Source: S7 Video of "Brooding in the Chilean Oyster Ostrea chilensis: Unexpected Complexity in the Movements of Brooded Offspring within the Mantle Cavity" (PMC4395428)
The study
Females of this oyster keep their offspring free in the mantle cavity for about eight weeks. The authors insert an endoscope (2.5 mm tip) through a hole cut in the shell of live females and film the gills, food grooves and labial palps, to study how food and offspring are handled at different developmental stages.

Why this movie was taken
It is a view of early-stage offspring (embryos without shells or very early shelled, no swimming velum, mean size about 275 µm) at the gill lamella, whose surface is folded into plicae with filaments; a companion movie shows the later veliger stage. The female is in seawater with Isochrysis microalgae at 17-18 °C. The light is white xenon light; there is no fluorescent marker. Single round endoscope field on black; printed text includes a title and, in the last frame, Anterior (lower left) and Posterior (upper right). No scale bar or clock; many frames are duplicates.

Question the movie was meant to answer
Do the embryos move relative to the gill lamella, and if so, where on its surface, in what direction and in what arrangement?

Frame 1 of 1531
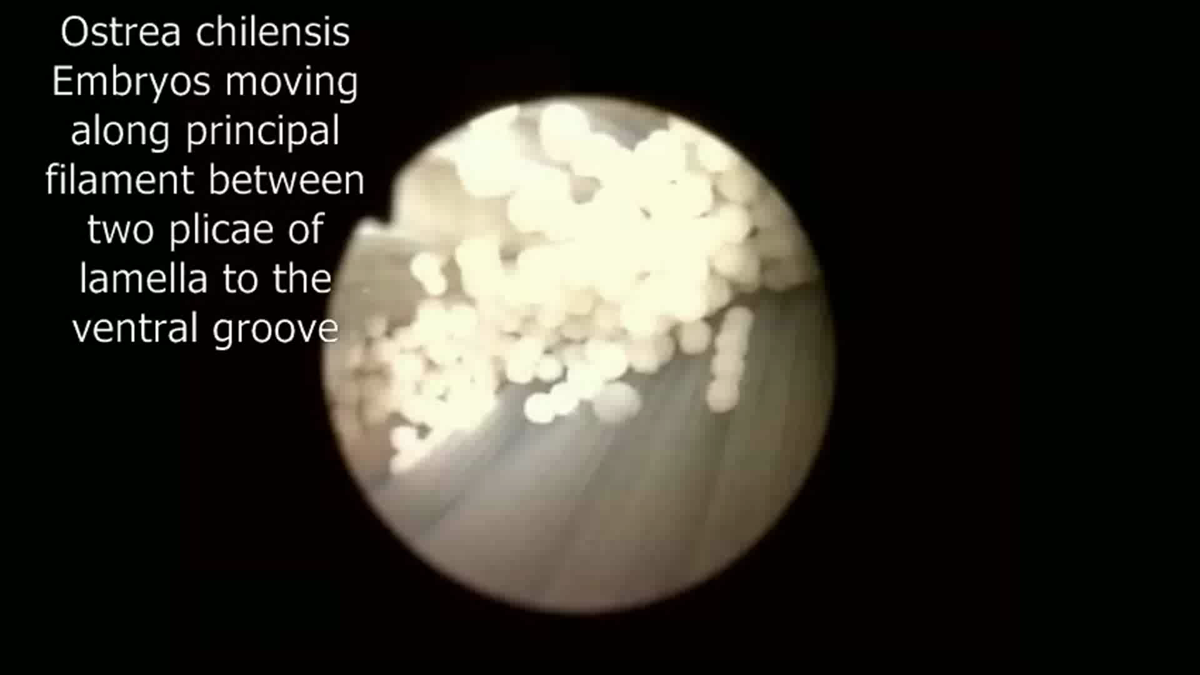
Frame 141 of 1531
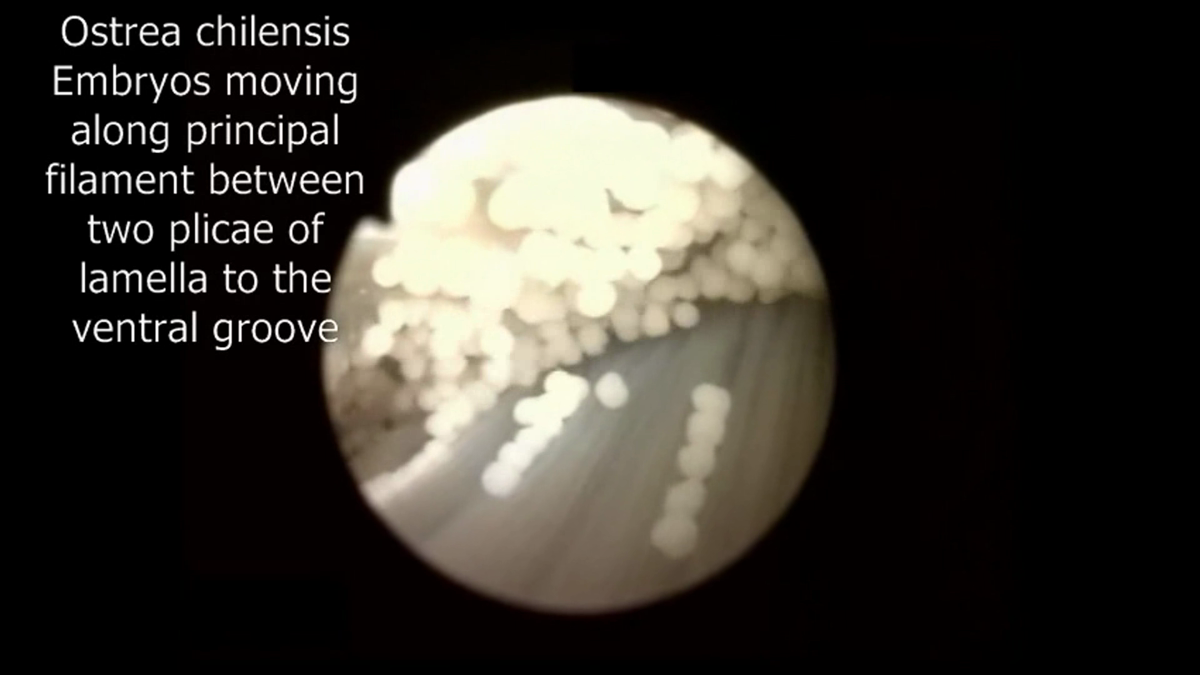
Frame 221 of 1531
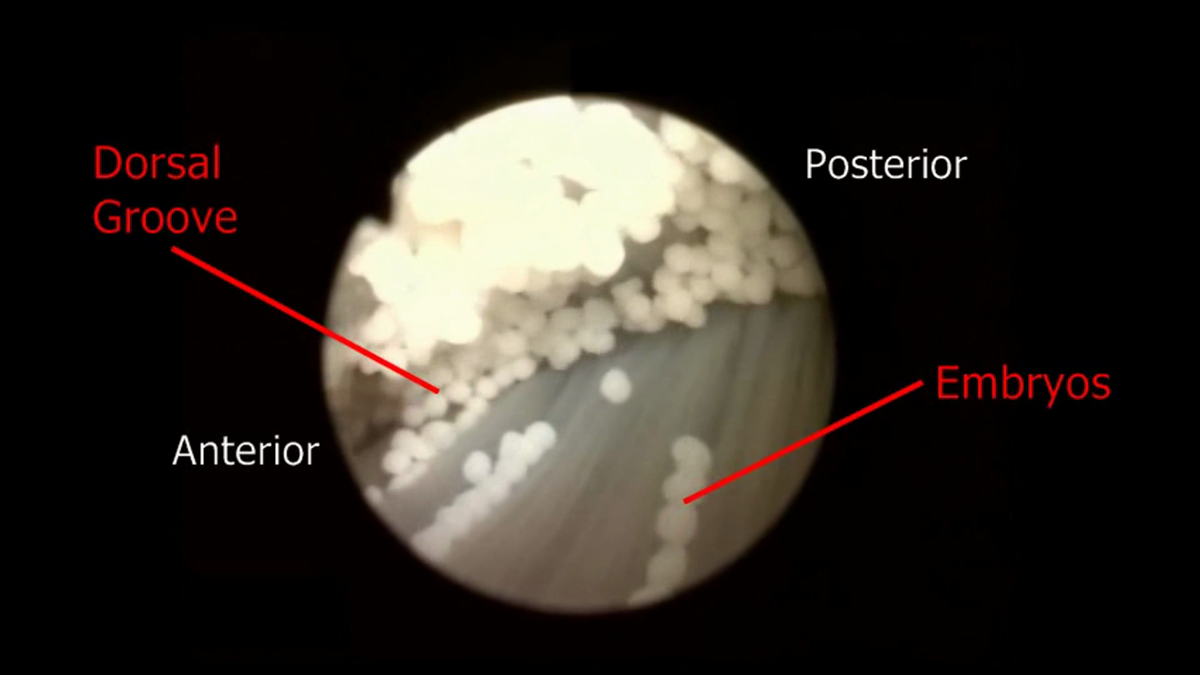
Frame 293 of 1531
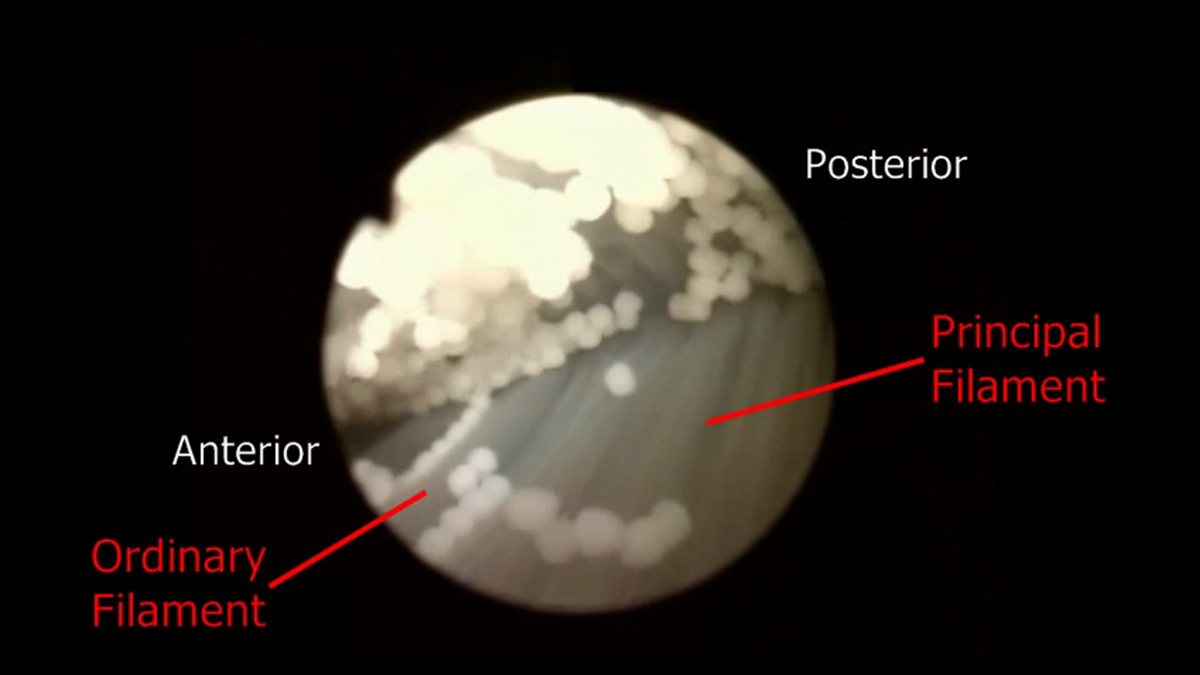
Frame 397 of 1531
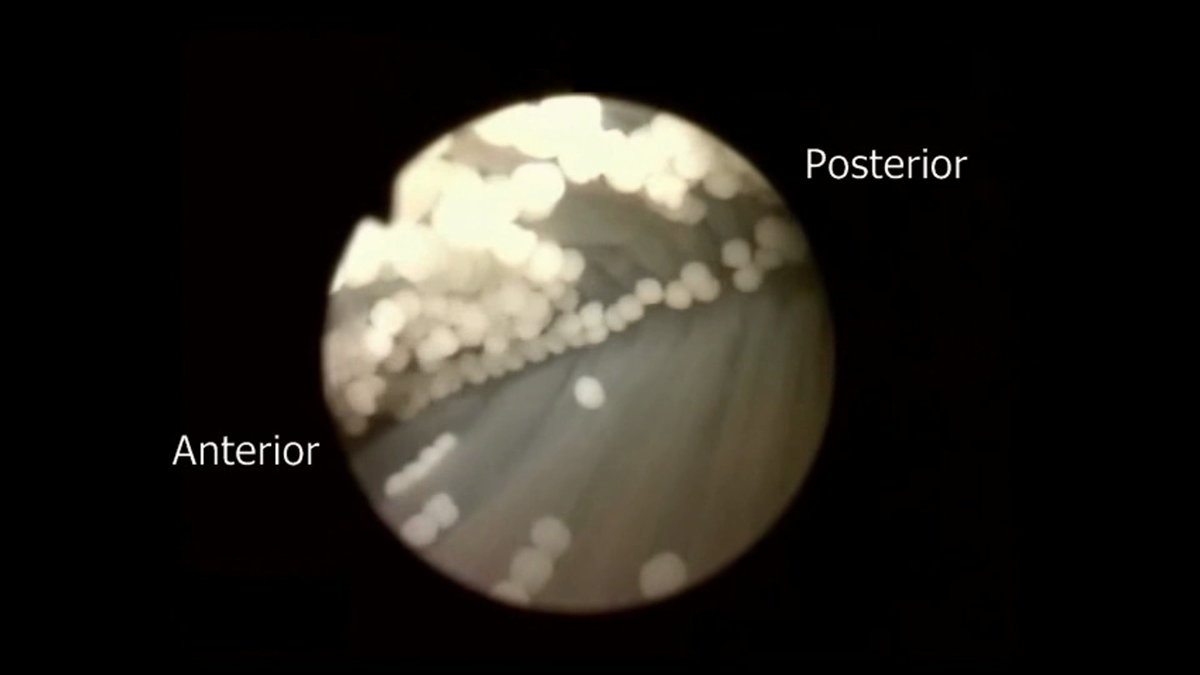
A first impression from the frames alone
Ventral files repeatedly re-form along what looks like the same posterior trough. Seen: a posterior file lies at nearly the same place on the folds at frames 1-219, again at about 655-1005 after the cut, again at 1133-1267 after a surge, and again at 1477-1529 after a second surge. The folds keep their place within each view and look similarly placed across the cut, while much of the lamella between this file and the more anterior rows carries only singles or short groups, even when the brood margin touches it all along. My notes treated each file as a new event. Inference: a few tracks, perhaps the principal-filament troughs, are preferred exits, so export depends on gill architecture as well as on where embryos happen to lie. Alternatives are that this trough is simply the best viewed, or that the brood tends to bulge there.

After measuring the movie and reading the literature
Oyster embryos reuse one lane across the gill
In one brooding Chilean oyster, embryos crossing the gill kept using the same narrow lane in four episodes (28 of 29 tracks there moved outward), two other lanes were used less reliably, and only 11 of 35 tracks outside the lanes moved outward.

Three things could not be tested: which groove type the lanes are, whether cilia or water currents drive them, and whether other females show the same. The evidence is one female in one view, and two of the three lanes failed in one episode.

Embryos of the Chilean oyster leave the brood mass and cross the folded gill toward its ventral edge. The first reader noticed a single-file row re-forming in what looked like the same posterior trough. I unwrapped the gill so that each fold has an angle and tracked embryos along and across the folds.

The observation holds. The movie has one cut and two surges. Fold lines stay within about 2-3 degrees across the cut. The posterior file sits near 109-111 degrees in 4 of 4 episodes, with one double-width exception, and refills after each surge has emptied it.

In that lane 28 of 29 tracks moved ventrally. Two anterior lanes are less reliable: 16 of 25 and 17 of 21, with 2 of 5 each in frames 1130-1285. Outside the lanes, 11 of 35 tracks moved ventrally; the rest stalled or went back. Lanes defined before the cut predict movement after it: 43 of 57 against 11 of 34, or 19 of 23 against 7 of 26 after merging neighbouring tracks. Rotated lane sets do as well in 1-7% of cases. The result survives shifts from -1 to +2.5 degrees but not -1.5, and fold profiles allow an offset that large. Before the cut only one track lay outside the lanes, so the contrast there is untested.

Contact with the brood does not seem sufficient. Near-margin tracks left ventrally in 5 of 6 cases at the posterior lane and 4 of 29 elsewhere, though numbers are small. A separate flux index is mixed, with some off-lane sectors as high as lanes.

The best explanation is that gill architecture fixes the lanes, probably grooves between plicae. That is inferred. Currents shaped by the folds, or mucus holding files together, are not excluded.

The authors already state that offspring travel between two plicae and that embryos detach and fall. Their lamella figures pool speeds or draw a schematic. Reuse of one lane, and poor transport outside lanes, are not described in the passages read. S8 shows veliger rows in troughs, but 0 of 3 other movies showed reuse of one. Six searches found no closer study. This is a modest, measured extension of a stated route; flux per groove in other females, with histology, is the deciding test.

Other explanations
1. This trough is just the best viewed (about 5%): off-lane embryos were seen and tracked, and 24 of 35 stalled or moved dorsally.
2. The brood bulges or supplies more embryos there (about 15% as main cause): near-margin departures 5 of 6 against 4 of 29 speak against it, but the numbers are small; loading at 116-128 deg is as high (0.66-0.72 against 0.62) with a flux index that is mostly lower, not everywhere.
3. Water currents shaped by the folds, rather than cilia, set the lanes (about 20% as a major part; overlaps the best reading): not testable here. Dorsal drift outside lanes fits the inhalant flow and "falling" in the paper.
4. Mucous strings hold files together: untested; does not explain re-formation at the same angle after surges emptied the lane.
5. Chance alignment of few files (about 5-10%): rotated lane sets do as well in 1-7% of cases, depending on lane width.
6. Reused footage: unlikely; frames 1 and 1477-1528 look alike but embryo shapes and the anterior mass differ.

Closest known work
Nearest, and the only paper opened: PMC4395428 (the source). Same: embryos move ventrally between two plicae, and many detach and fall back. Left as new: the same lane is used in 4 of 4 episodes, and tracks outside lanes are mostly stalled or dorsal (24 of 35). PMC10127303 (golden mussel gill cilia) was seen in search only, not opened. Six searches returned no other paper on embryo lanes on an oyster gill; the classic endoscopy work on plicate oyster gills did not appear and was not read. The source notes that food on the principal-filament route moves to the dorsal groove, opposite to these embryos.

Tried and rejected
(a) Fold cross-correlation beside bright files hit its search limit in many windows and was discarded; fold-line positions were used instead. (b) Profiles of late clip 1 against 1320-1430 gave an offset of -1.0 to -2.0 deg at most settings. Zero shift was kept because clip 1 drifts and the files match directly; results hold from -1.0 to +2.5 deg and fail at -1.5 or below and mostly above +3. (c) The raw 2-deg histogram correlation is 0.52, the best of 22 rotations but another gives 0.44. (d) The flux/occupancy index is mixed and its mask leaks onto folds; not used as main evidence. (e) My first claim of three equally working lanes was narrowed: frames 1130-1285 gave 2 of 5 in each anterior lane, and between-lane contrast in clip 1 rests on 1 track. (f) Flanking sectors are not clean: 47% of track time at 96-100 deg and 58% at 104-108 deg is ventral. (g) Principal and ordinary filaments could not be told apart.

